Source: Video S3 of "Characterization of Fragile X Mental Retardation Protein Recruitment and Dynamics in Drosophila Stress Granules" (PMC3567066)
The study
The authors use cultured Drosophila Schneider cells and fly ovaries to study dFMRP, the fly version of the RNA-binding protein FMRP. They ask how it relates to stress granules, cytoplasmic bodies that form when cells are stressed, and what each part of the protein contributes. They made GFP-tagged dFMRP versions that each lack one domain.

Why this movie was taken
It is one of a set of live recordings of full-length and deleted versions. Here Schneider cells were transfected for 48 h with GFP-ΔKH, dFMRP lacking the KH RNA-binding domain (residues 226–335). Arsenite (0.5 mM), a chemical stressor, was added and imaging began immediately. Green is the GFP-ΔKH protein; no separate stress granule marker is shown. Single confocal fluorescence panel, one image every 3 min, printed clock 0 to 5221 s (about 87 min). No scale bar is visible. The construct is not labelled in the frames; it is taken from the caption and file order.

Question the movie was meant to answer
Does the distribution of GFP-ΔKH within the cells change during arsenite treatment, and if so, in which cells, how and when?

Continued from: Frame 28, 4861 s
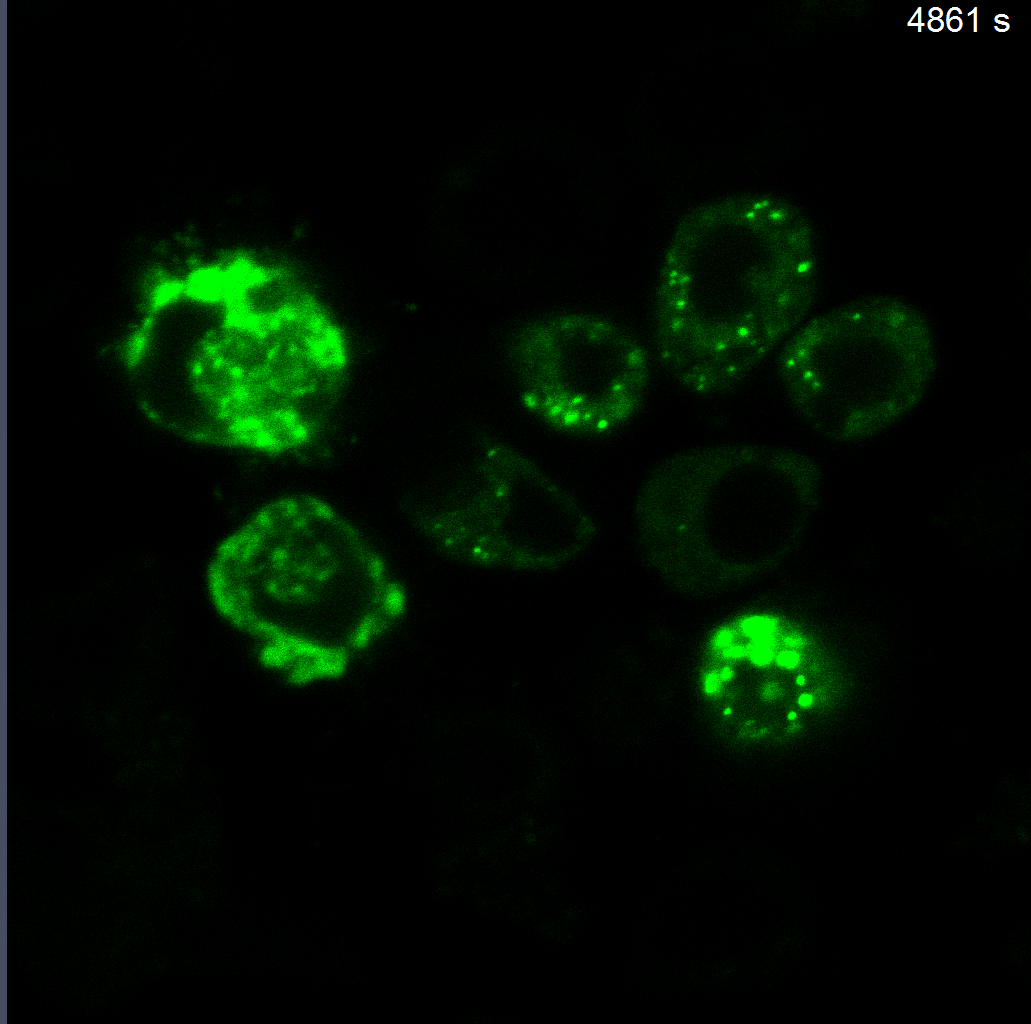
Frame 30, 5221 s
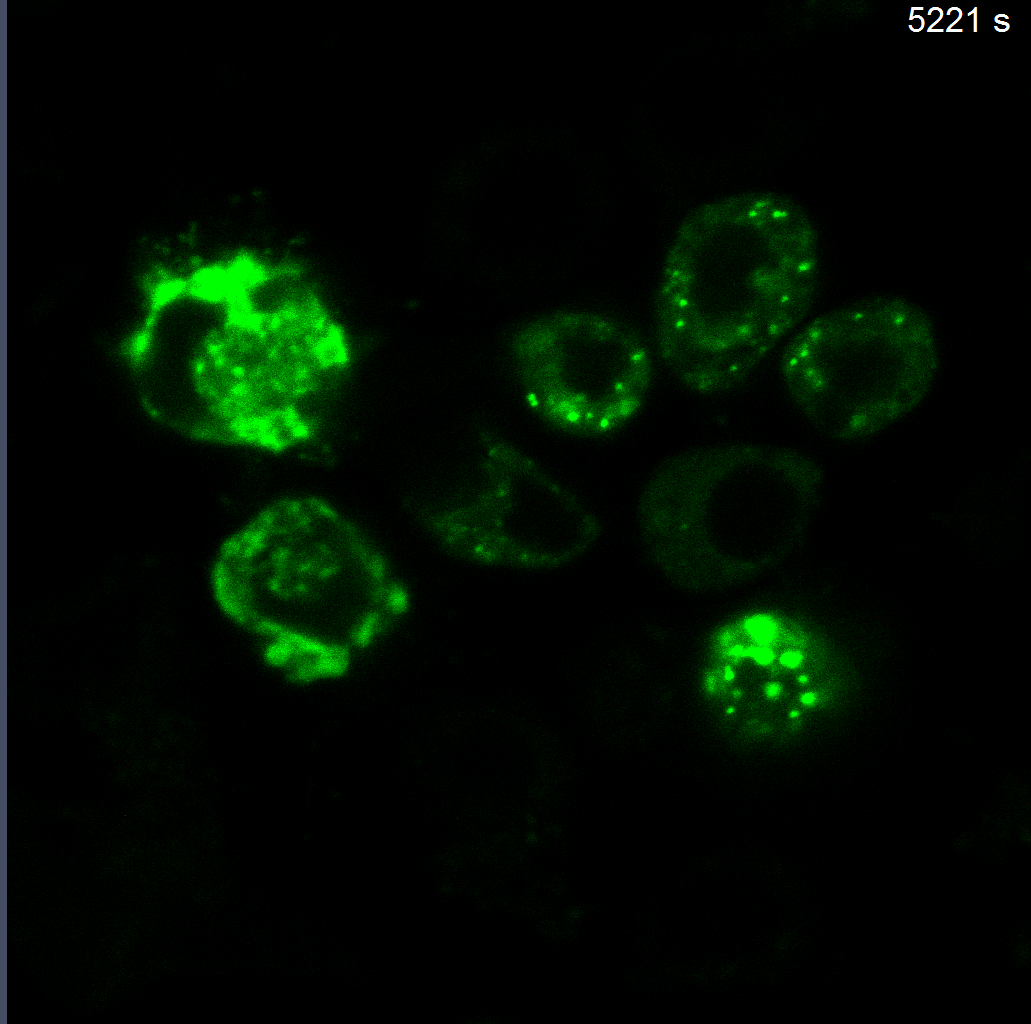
At 87 min of arsenite, GFP-ΔKH shows no wholesale late condensation, though the two diffuse cells end more granular than they began. The brightest keeps its few compact foci within the inner patch, and the less bright one has a spotted rim and inner patch. Limited assembly of the mutant is possible there, but the broad cytoplasmic pool remains.

Elsewhere the granules change in opposite directions from cell to cell. The uppermost cell loses several foci from its lower cytoplasm, and the wedge-shaped punctate cell's foci fade. The rightmost cell's foci near its upper edge sharpen, and the central cell resolves a pair at its edge while its main cluster blurs. In the clumped cell, the patch in the dark centre becomes a compact body as clumps along one side dim. Bodies passing through a shifting focal plane explain this better than simultaneous assembly and dissolution, and the central body may lie in cytoplasm over or under the nucleus.

The nearly smooth cell has only its one, now fainter, focus. Across the movie, GFP-ΔKH mostly stays in its starting state, diffuse or in pre-existing granules. Deleting the KH domains may slow stress-induced recruitment, but without a stress granule marker the cells may simply have formed few granules.

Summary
DFMRP binds mRNAs and represses their translation. In other work, arsenite stalls initiation, and the released mRNPs condense into stress granules. Here the Schneider cells carried GFP-ΔKH in different states before arsenite could have had much effect: at 0 s two cells were bright and mostly diffuse, four had small cytoplasmic foci, one was faint with a single dim focus, and one was heavily clumped. By 540–1260 s the central punctate cell had regrouped its foci to one side and looked smaller in section, while the two bright diffuse cells drew in and their cytoplasm coarsened into a connected, patchy network. The faint cell's focus was lost by 1260 s. From 1981 to 3421 s most foci kept their arrangement, and the less bright diffuse cell slowly remodelled its edge. Around 3601–4141 s the faint cell's focus returned at nearly the same place beside the nucleus, and from 4141 s a few compact foci stood out in the brightest cell's inner patch and lasted to 5221 s. By then other foci were sharpening in some cells and fading in others, which suggests a focal shift. No cell showed wholesale transfer of diffuse protein into new granules.

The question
Partly answered. GFP-ΔKH does change distribution, but modestly and differently in each cell. The clearest change is coarsening in the two bright diffuse cells (0 versus 1260 s), which persists to 5221 s; cell contraction or crowding by organelles could explain it as well as RNP condensation. The brightest cell's late foci (4141–5221 s) are the best candidate for assembly, but focal drift is not excluded. The central cell's foci regroup by 540 s. The faint cell's late focus is not evidence for assembly, since one was already there at 0 s. Foci at 0 s show that granules need not depend on arsenite; in other work KH-deleted dFMRP also forms granules in unstressed cells (PMC8903291). In the companion recording of GFP-ΔPP under the same treatment, initially diffuse cells become clearly granular by 1260–1981 s, so the weak response here is not simply what every deletion does. That is one field of each, without a stress granule marker, and in other work dFMRP with disrupted KH domains still joins stress granules (PMC8903291). The movie therefore cannot show whether losing KH impairs recruitment.

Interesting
First, the amount of protein does not predict granules: of the cells with the most signal, two are mostly diffuse and one is heavily clumped, while dim cells hold foci. Limiting RNA or partner proteins, or differences in cell state, could explain this. I am confident of the pattern in these eight cells, but not of the cause. Titrating expression and staining for P-body and stress granule markers would test it.

Second, neighbouring foci in the punctate cells stay separate for long periods (2701–3421 s), suggesting gel-like or anchored bodies. In other work, ΔKH granules exchange slowly and resist 1,6-hexanediol, as aggregates would (PMC8903291). I am moderately confident, because focal drift hides some events. FRAP, 1,6-hexanediol and microtubule depolymerisation in these cells, followed in z-stacks, could separate material properties from anchoring.

Third, the brightest cell has fine projections along one edge at 0 s and shows them around more of its margin by 1260–2701 s, as it draws in and its cytoplasm coarsens. They may be retraction fibres left as arsenite shrinks the cell, or the cell may be unhealthy from high expression. The change is clear, but its cause is uncertain. Membrane, actin and viability dyes, with untreated and GFP-only controls, would help distinguish these.

